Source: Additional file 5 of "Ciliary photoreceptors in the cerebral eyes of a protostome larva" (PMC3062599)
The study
The authors examine the larval eyespots of the brachiopod Terebratalia transversa by electron microscopy and gene expression, and test whether early embryos, which have no pigmented eyespots, respond to light.

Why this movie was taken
It is the after-light part of a behaviour assay. Untreated middle gastrula stage embryos, which are ciliated and swim, are in a round phototaxis chamber 1.7 cm across, on a stereo microscope lit from below through a red filter. The assay had red light alone, then about 30 min of added white light from one side (the left, by the caption of the companion movie), then red light alone again. This clip is from the last period, about 10 min after the side light went off by its caption (the methods give 5 min for this period). Single panel, greyscale, no fluorescent marker. Two frames per second; the printed clock runs from 15:17:37 to 15:19:37; playback is 5× real time. No scale bar.

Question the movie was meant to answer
How are the embryos distributed across the chamber, and how do they move, once the directional light is off?

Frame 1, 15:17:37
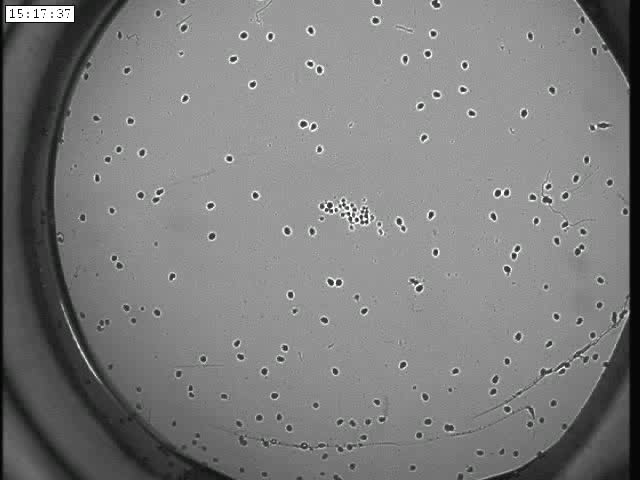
The system is a population of Terebratalia middle gastrulae, each a tiny swimmer driven by its ciliated ectoderm. In brachiopod embryos, ectodermal cells typically carry single motile cilia whose combined beating pushes the embryo forward, usually while it spins about its long axis. There are no pigmented eyespots to shade a receptor, and probably no working nervous circuit yet, so any steering toward light would probably have to come from photosensitive cells that alter ciliary beating locally, perhaps as rotation sweeps them through the light. The red background is meant to reveal the embryos without giving a directional cue; this period asks what they do once that cue is gone.

The embryos are now dispersed through most of the chamber, many slightly oval, as expected of gastrulae with an established axis. They are not massed on the formerly lit left side, and the lower and right regions are well populated. That fits loss of any light-driven bias, but one frame cannot show redistribution or swimming. Near the centre lies a tight cluster of mostly smaller round bodies, probably arrested eggs or embryo fragments gathered passively. Several embryos lie along fibres near the lower right margin, possibly snagged; motion will test both guesses.

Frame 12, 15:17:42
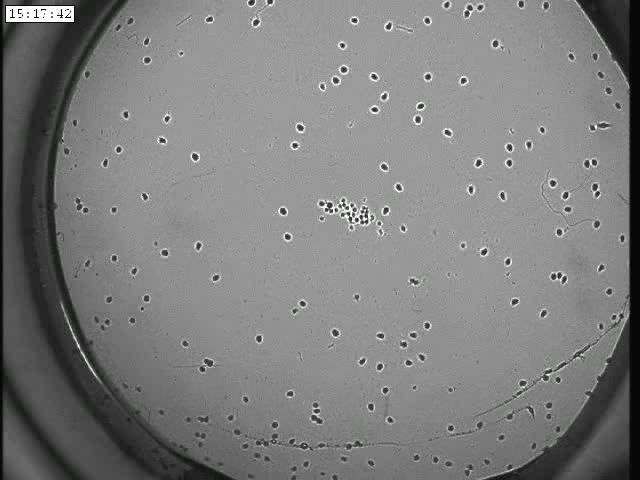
The embryos are swimming under their own power, and neighbours often hold different courses. Near the centre, two embryos cross toward the top left while another passes the cluster heading toward the upper right, and one above it also travels rightward. A single current or settling could not carry them all, so ciliary beating probably supplies the thrust. Taking the chamber as 1.7 cm, travelling embryos make roughly 0.2–0.5 mm/s, on gently curved paths that weave slightly from side to side, without obvious stops. Helical swimming, characteristic of most ciliated larvae (PMC7017327), would look like this in projection.

One bias is shared. About three quarters of the paths bend counterclockwise as printed, and near the walls about four fifths of swimmers head down along the formerly lit side and up along the opposite side. A common handedness of ciliary swimming or a slow rotating flow could cause this; it is not a drift toward the formerly lit wall.

The central cluster keeps its arrangement, and the embryo that brushes its edge swims on, which supports a passive heap of non-swimming bodies. The snagging guess needs narrowing: several embryos beside the fibres have moved away, while a few dark bodies stay put.

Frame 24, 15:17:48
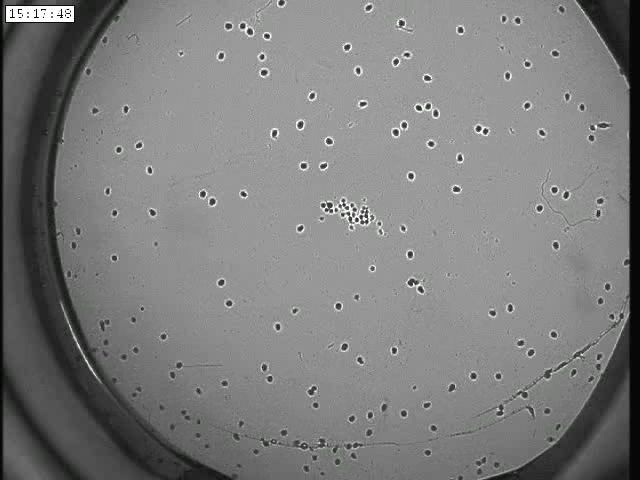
The population keeps swimming on separate courses, but it now looks mixed in activity. Most embryos change place over these 6 s, while several full-sized ones hold position, including one above and to the left of the cluster and a few toward the left wall. These may be resting on the floor, held by debris, or spinning with the axis vertical; cilia are not resolved, so a stationary embryo need not have stopped beating. My earlier impression of swimming without stops therefore applies only to the travelling embryos.

A small round body right of the cluster glides steadily leftward beneath it, about 2.5 mm or roughly 0.4 mm/s, as fast as its larger neighbours. It is probably a ciliated small embryo or fragment, so small size alone does not mark a non-swimmer, though the heap itself still does not move.

Above the cluster, embryos meet or overlap and then travel on without forming clumps. No common turn toward the formerly lit side appears.

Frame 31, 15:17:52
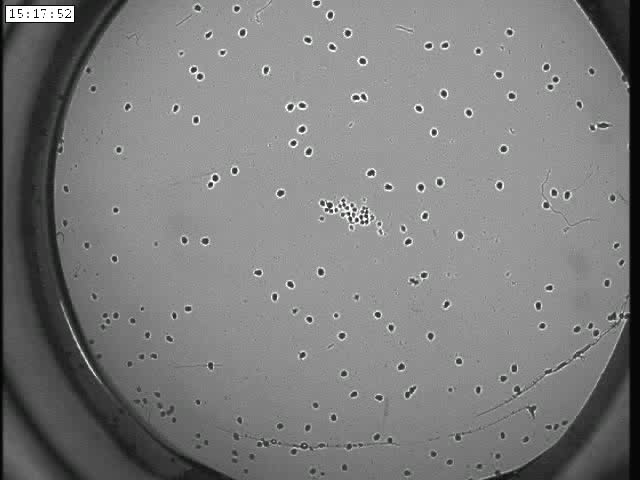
The embryos set their own pace, and the spread in activity is wider than simply swimming or resting. Three neighbours above and to the right of the cluster start almost touching: one stays put, one creeps away at roughly 0.2 mm/s, and one swims straight down past the others at nearly 0.5 mm/s. A shared current would not readily separate them like this, so they probably differ in ciliary thrust, axis tilt or contact with the floor.

Just above the cluster, two embryos meet head-on, overlap, then separate with little change in course or pace, most simply by slipping past at different depths. Nothing suggests adhesion or an avoidance turn.

The small round body seen gliding beneath the cluster now curves downward, still at about 0.4 mm/s, which strengthens the case that it is ciliated. A few embryos near the left wall hold position while others pass in several directions, and the population still shows no collective movement toward the formerly lit side.

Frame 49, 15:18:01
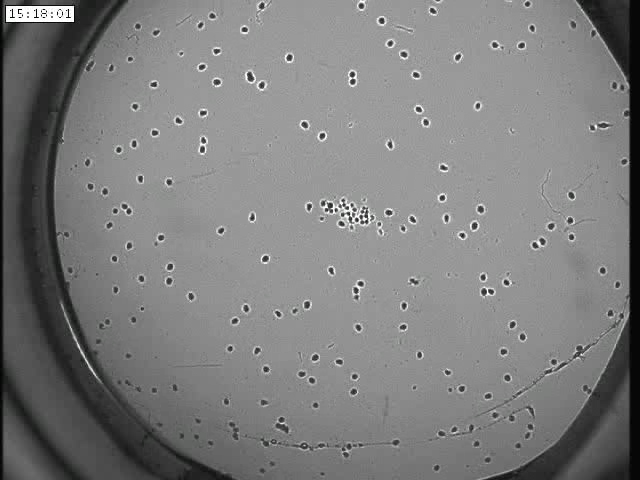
The embryos' persistent individual swimming is now reshuffling the population on a local scale. Over these 9 s the middle of the formerly lit side fills from about 8 to 18 embryos and the upper left gains a few, while the lower left and the right side stay populated. This looks like swimmers carrying their courses across the chamber rather than renewed light-directed gathering, since the halves of the chamber stay about equal. About three quarters of the paths still bend counterclockwise, so the common turning sense persists.

Ciliary drive still differs between neighbours. In a loose group of five above the cluster, one embryo holds its place while the others leave. Farther right, the embryo that stayed put before still has not moved, even as others pass close by, so its arrest is lasting, perhaps from floor contact or weak thrust. A nearly touching pair swims left and gradually separates, again without adhesion.

One embryo curves along the cluster's upper edge and continues left at roughly 0.5 mm/s without stopping. Another has just reached the lower edge; whether it stays is not yet clear. The heap itself remains passive.

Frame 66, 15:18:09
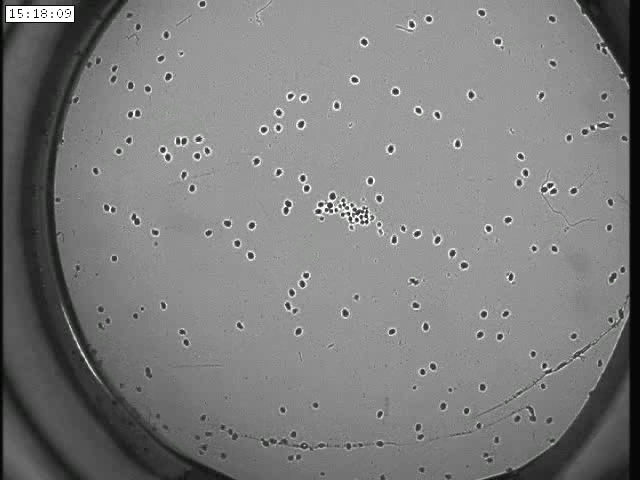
The embryos' independent ciliary swimming is now creating and breaking up local groups. Several near the formerly lit wall draw together and scatter within seconds, while others leave the upper left in a loose downward stream. By the end, the upper chamber has lost about two thirds of its embryos and more lie level with or just above the cluster. The lower left also thins, so light-driven gathering is not returning. Crossings of curved paths can explain these groups. The downward stream also fits the common circuit: about two thirds of swimmers on the formerly lit side head down, and nearly four fifths of all paths bend counterclockwise, through shared handedness, a weak circulation or both.

The embryo I left at the cluster's lower edge does not stay: it slides left and swims clear, so touching the heap need not trap a swimmer. Two more now reach its upper left edge at roughly 0.3–0.4 mm/s; their fate is open. Above and right of the heap, one full-sized embryo still holds position as others pass closely, supporting the earlier reading of a lasting arrest by floor contact or weak thrust.

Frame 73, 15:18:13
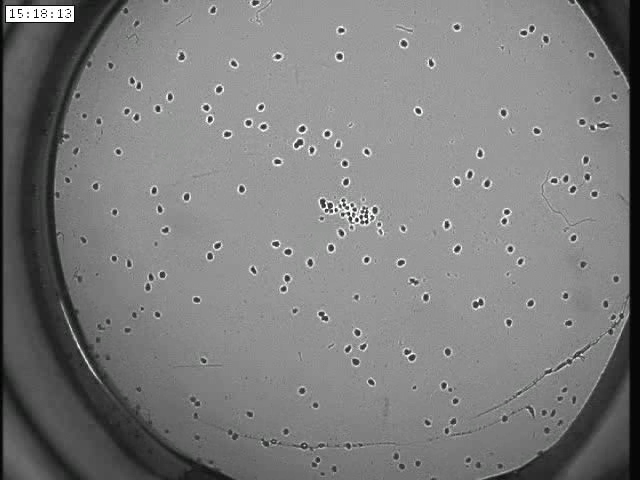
The embryos' own ciliary thrust breaks up a group. Of about eight embryos gathered left of the cluster, some swim up, some right and some down toward the formerly lit wall, the quicker ones at roughly 0.5 mm/s. Close neighbours fanning out like this show that no flow here is strong enough to carry them together. The chamber-wide bias nevertheless persists: four fifths of paths bend counterclockwise and about two thirds of swimmers on the formerly lit side head down. Individual headings and a common turning sense therefore coexist, as expected if every embryo's beat has the same handedness. Meanwhile, another loose group forms just above the cluster, so gatherings still look like brief path crossings.

Of the two embryos that had reached the heap's upper left edge, at least one backs out and swims up and right, so contact is again reversible; the other cannot be told from the heap. New arrivals touch its left and right ends.

Above and right of the heap, the full-sized arrested embryo stays fixed while its neighbour leaves at about 0.6 mm/s. Two near the left wall also hold still, probably through floor contact or weak thrust. Light-directed gathering still does not return.

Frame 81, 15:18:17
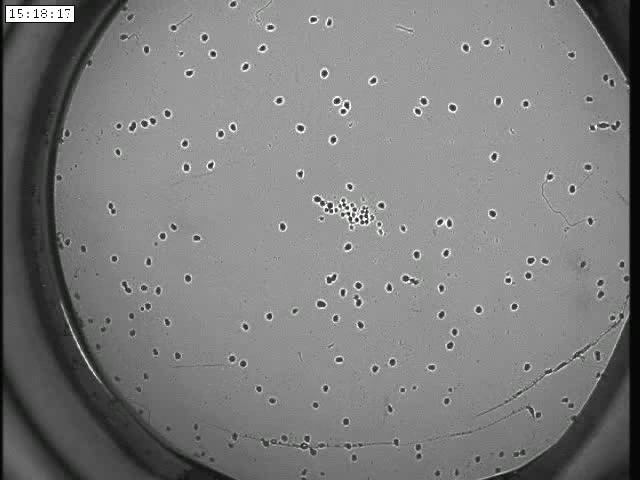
Separate ciliary courses now break up the loose group above the heap and assemble another below it. An overlapping pair in the upper group slides apart within a second, and two other embryos there overlap briefly, then part. The space just above the heap thins while about seven embryos come together beneath it, so these groups still look like crossings of paths rather than attraction or adhesion.

Two embryos below and left of the heap first travel rightward side by side, then split as one turns down and the other holds level at about 0.4 mm/s. Similar headings in neighbours can therefore be temporary, though a weak local flow may contribute. Another embryo slides down the heap's upper left edge more slowly, roughly 0.25 mm/s, perhaps slowed by contact.

The arrested embryo well above the heap and two near the formerly lit wall still hold position as others pass. No light-directed gathering returns.

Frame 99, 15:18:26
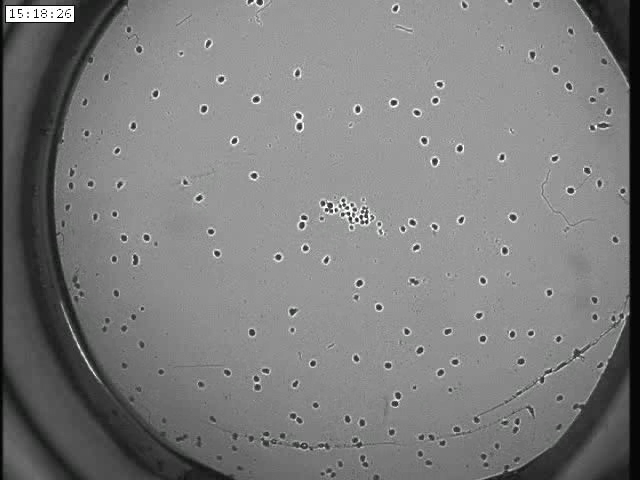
The gathering beneath the heap proves temporary: most of its embryos swim off, many further down the chamber, leaving only a few scattered there. Above and right of the heap, two swimmers converge on the arrested embryo, overlap it and part again within about 1.5 s, further evidence that these groups are path crossings without adhesion.

The heap does not hold swimmers either. An embryo at its right end leaves rightward at about 0.4 mm/s, while another arrives from above, skirts or passes over its upper right part, and emerges at nearly 0.3 mm/s. The embryo sliding along the upper left edge also swims clear, still at only about 0.25 mm/s. That weakens my suggestion that contact slowed it; it is probably a weaker swimmer, or partly tilted out of the viewing plane.

The arrested embryo holds its place and the direction of its long axis throughout this contact, so passing swimmers do not dislodge it. Two near the formerly lit wall also remain. Swimmers still occupy both sides, with no clear return of light-directed gathering.

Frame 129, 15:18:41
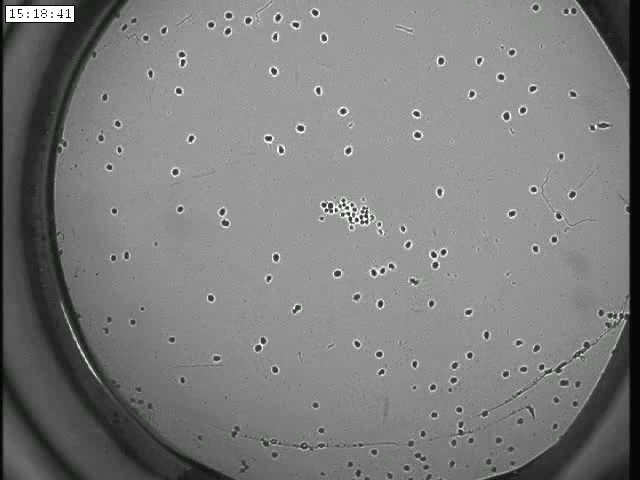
The embryos' steady ciliary swimming keeps redistributing the population without bringing it back to the formerly lit wall. The middle of that side thins over these 15 s, while the upper chamber fills as a loose set of embryos heads up toward its edge. Their shared heading may be chance or a weak local flow.

Near the lower right fibres, about seven embryos draw together over several seconds and then spread apart by the end, while new trios form below and right of the heap. This again fits crossing paths rather than adhesion.

A few bodies do not join the mixing. The arrested embryo well above the heap still holds its place as another overlaps and passes it, and a smaller body just right of the heap also stays put. On the right, an embryo at the end of a thin thread barely shifts, so it is probably tethered. That revives the snagging idea for this individual, though most embryos near fibres swim freely.

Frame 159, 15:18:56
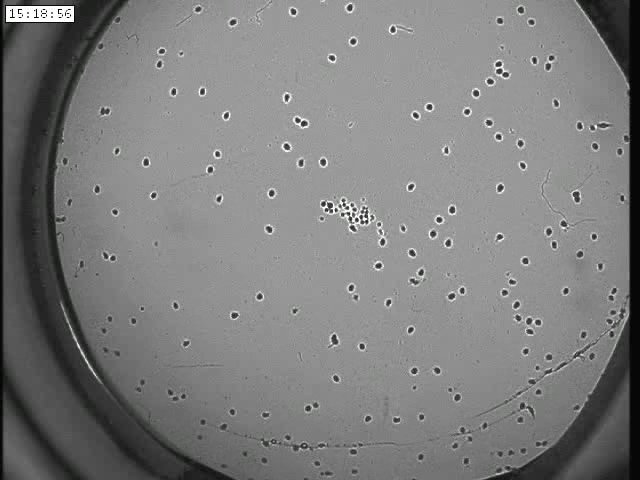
The embryos' ciliary swimming keeps the population turning over, and the loose set that was heading for the upper edge has broken up within seconds. Their shared course was therefore short-lived and gives no sign of a lasting stream.

More embryos now lie to the right of the heap than to its left, with only about 38% in the formerly lit half. Right of the heap, trios and groups of about four to six repeatedly assemble and dissolve, and new foursomes stand in the upper right and above the lower right fibres. Chance crossings still explain this best, although repeated crowding on this side could reflect weak flow. Nothing suggests a return to the formerly lit wall.

Visitors touch the heap's upper, left and lower edges, and the earlier ones leave while the heap keeps its arrangement. The arrested embryo well above it has not moved, so it probably lacks effective thrust or is stuck to the floor. The embryo at the thread's end is the same individual as before: it stays within about its own width of one place, turning slowly there, while a second now lies against it. Tethering by the thread is therefore likely.

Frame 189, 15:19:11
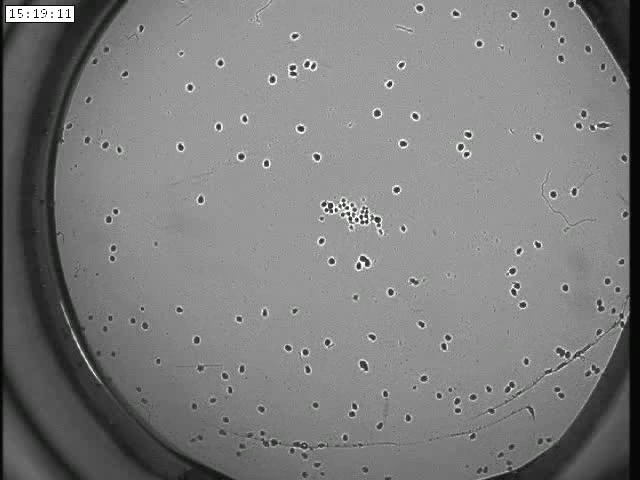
The embryos' ciliary swimming clears the crowd beside the heap within 15 s. The area immediately right of the heap falls from about seven embryos to two, the upper right groups have scattered, and swimmers now populate the lower chamber, including the lower left. So that crowding was temporary, which weakens the idea of a weak flow collecting embryos there. The wider right side does not empty: only about two fifths of the population lies in the formerly lit half, so there is no return to that wall. Near the walls about four fifths of swimmers on that side are heading down and most on the other side up, the common circuit again.

The arrested embryo above and right of the heap shifts by only about a tenth of its width in these 15 s and keeps its long axis pointing the same way as others pass. That fits firm contact with the floor, and gives no sign of pivoting. Two embryos near the left wall and the small body right of the heap also remain in place.

Several visitors touch the heap and leave without rearranging it; one now rests at its right end. Below, swimmers converge into a tight, overlapping trio whose fate is open.

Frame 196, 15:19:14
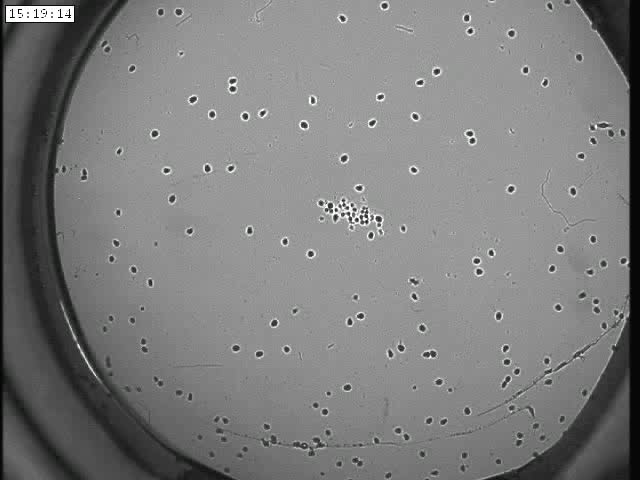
The embryos' independent ciliary thrust resolves the trio below the heap: within about a second it begins to separate, two members heading down while the third swims up and left at roughly 0.4 mm/s to the heap's lower edge. Another embryo comes from above, passes the heap's right end and emerges beneath it, while the one already resting there stays. A new trio near the lower right fibres also forms and loosens within seconds, again pointing to path crossings without adhesion.

The embryo at the thread's end holds its place while its neighbour leaves leftward at about 0.4 mm/s, strengthening the case for tethering. Above and left of the heap, another embryo wobbles by roughly half its width around one spot with no neighbour close by. Nudging cannot easily explain that; it is probably still beating its cilia and pivoting against the floor. The embryo above and right of the heap stays fixed.

Swimmers still occupy both sides, with no gathering at the formerly lit wall.

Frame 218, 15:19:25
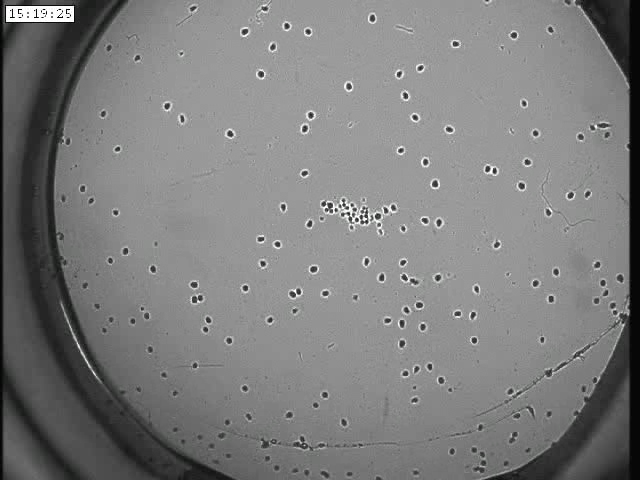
The embryos' ciliary swimming again shifts where the population is dense. Loose groups below the heap grow on both sides, together from about 13 to 27 embryos, partly because several swimmers head up from the lower chamber, and the lower right thins. Left of the heap a passing group of about eight forms and then partly disperses. With no directional light, this still looks like turnover of individual courses, with four fifths of the paths bending counterclockwise; there is no gathering at the formerly lit wall.

The embryo resting at the heap's right end stays for some seconds, then slides away rightward, slowly at first and then at roughly 0.3 mm/s, while others arrive in its place. Even a prolonged rest there is therefore reversible, and probably reflects weak thrust or light contact rather than lasting adhesion.

Above and right of the heap, the arrested embryo holds its place as two swimmers come against it, form a trio and leave within about 2 s. It is probably anchored to the floor. The embryo above and left of the heap keeps moving round one spot, a circle no wider than its own body, consistent with beating cilia and a tether.

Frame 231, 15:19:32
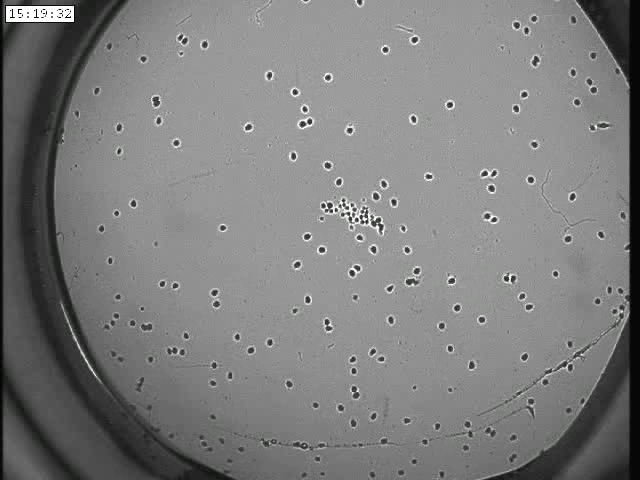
Embryos on opposing courses now converge at the heap, so ciliary thrust still outweighs any common flow there. Two swim down from above toward its right end at roughly 0.6 mm/s, while a third climbs past that end at similar speed without stopping; they finish as a loose trio. Other swimmers descend toward the heap's upper edge. Below it, several move leftward or upward, and the dense loose groups there thin out.

The upper right gains about eight embryos within 7 s, while the middle of the formerly lit side stays sparse. Small groups at the lower left do not amount to gathering at that wall. After nearly two minutes, turnover without lasting accumulation is the consistent pattern in this dark-period record.

The arrested embryo above and right of the heap remains alone after visitors leave, supporting anchorage rather than mutual adhesion. The wobbling embryo and the one at the thread's end also keep their places, probably tethered or held at the floor.

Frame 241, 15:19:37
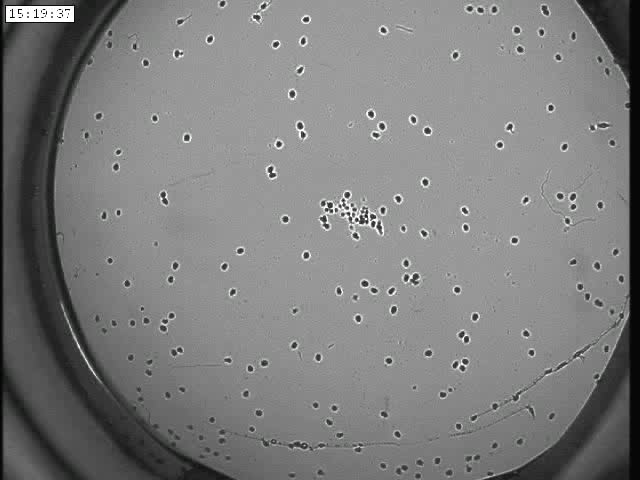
The embryos end the record as they began it: each swims on its own ciliary thrust, spread over both sides with no mass at the formerly lit wall. Just above and left of the heap, about six embryos crowd together and then part; two leave down and left, ending in overlap, while the wobbling embryo keeps its place. Visitors from above pass the heap's right end, and others slide leftward along its lower edge, one swimming clear. Another loose group forms below and right of it.

The fixed embryo above and right of the heap and the one at the thread's end remain as swimmers pass, consistent with anchorage.

Three quarters of the paths still bend counterclockwise, at about 0.05 radians per second, so swimmers trace wide arcs several millimetres in radius, and about 70% of those in the outer chamber go round that way. A rigid whirl of the water turning this fast would sweep bodies along at almost 0.3 mm/s near the walls; many embryos swim against the circuit, so shared ciliary handedness is the likelier main cause.

At 0.3–0.6 mm/s, a straight swimmer would cross the 1.7 cm chamber in about 30–60 s. Undirected swimming could therefore erase a light-driven gathering within minutes. This clip fits that, but showing that light caused a gathering requires the earlier periods.

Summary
Terebratalia middle gastrulae swim with ciliated ectoderm, and probably without a working nervous circuit: neurotransmitters were not detected even in late gastrulae (PMC3314550). At 15:17:37, already minutes after the side light went off, they are dispersed over both sides of the chamber. Travelling embryos keep moving, mostly at 0.2–0.55 mm/s (median about 0.38), on weaving, curved courses. Neighbours often head different ways, so ciliary thrust explains most movement. Yet roughly four fifths of paths bend counterclockwise as printed, even near the centre, and about 60–70% of swimmers in the outer chamber circulate that way, down the formerly lit side and up the other.

Swimming keeps changing local density: the left side fills by 15:18:01, the area right of the heap crowds by 15:18:56 and clears by 15:19:11, and the upper right gains embryos by 15:19:32. Groups form and dissolve within seconds. The heap of small bodies stays passive throughout.

A few embryos keep their places for the whole clip, including one above and right of the heap, which only creeps about 0.3 mm, one above and left of it, which pivots, at least two near the left wall, and one at a thread's end. At 15:19:37 the population remains dispersed.

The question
With the directional light off, the embryos are spread across the chamber and swim in many directions, without massing at the formerly lit left wall: on average about 45% lie in the left half (32–55% from moment to moment). The frames at 15:17:37, 15:18:01, 15:18:26, 15:19:11 and 15:19:37 show the distribution; the intervening sequences, such as 15:18:09–15:18:13, show the diverging courses.

The movie answers clearly for these two minutes. For the light response it needs its companions. The lit clip, clocked 25 min earlier, shows embryos crowded along the left wall, with at least 57% in the left half, so the dispersal here is a real difference. But the file offered as the before-light period is this same recording, frame for frame, so it supplies no independent baseline. Dispersal is already complete at the start, and its time course is unseen.

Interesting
1. The common turning sense also appears in the lit clip, so it does not depend on the light. Shared chirality of ciliary beating near a surface is likeliest. Embryos going with the circuit are only about 0.05 mm/s faster than those against it, which leaves room for a weak flow of a few hundredths of a mm/s. The bias is firm, the cause is not. Passive beads and a view from the opposite face would test it.

2. Some embryos hold their places while others pass. The one above and left of the heap circles a spot, swinging across it between half-second frames, and an embryo pivots at the same spot in the lit clip; it probably beats its cilia while held. The one above and right keeps its axis steady, so its cilia may be weak or pressed to the floor. Fixed position is certain, the cause is not. High-speed imaging of cilia and gentle dislodging would test it.

3. Embryos often pair or form trios, then part. Moving embryos lie within 0.25–1 mm of one another no more often than positions drawn from unrelated times, so chance crossings suffice and attraction is unlikely at that range. Contacts closer than this merge in the image; three-dimensional tracking would be needed.

4. The heap's small bodies have not moved since the lit clip, yet one similarly small body swam at about 0.4 mm/s (15:17:48–15:17:52). The heap may hold arrested eggs or fragments lacking cilia, while a ciliated fragment can swim. The difference in motion is fairly certain, the identities are guesses. Nuclear and acetylated tubulin staining of collected bodies would test this.

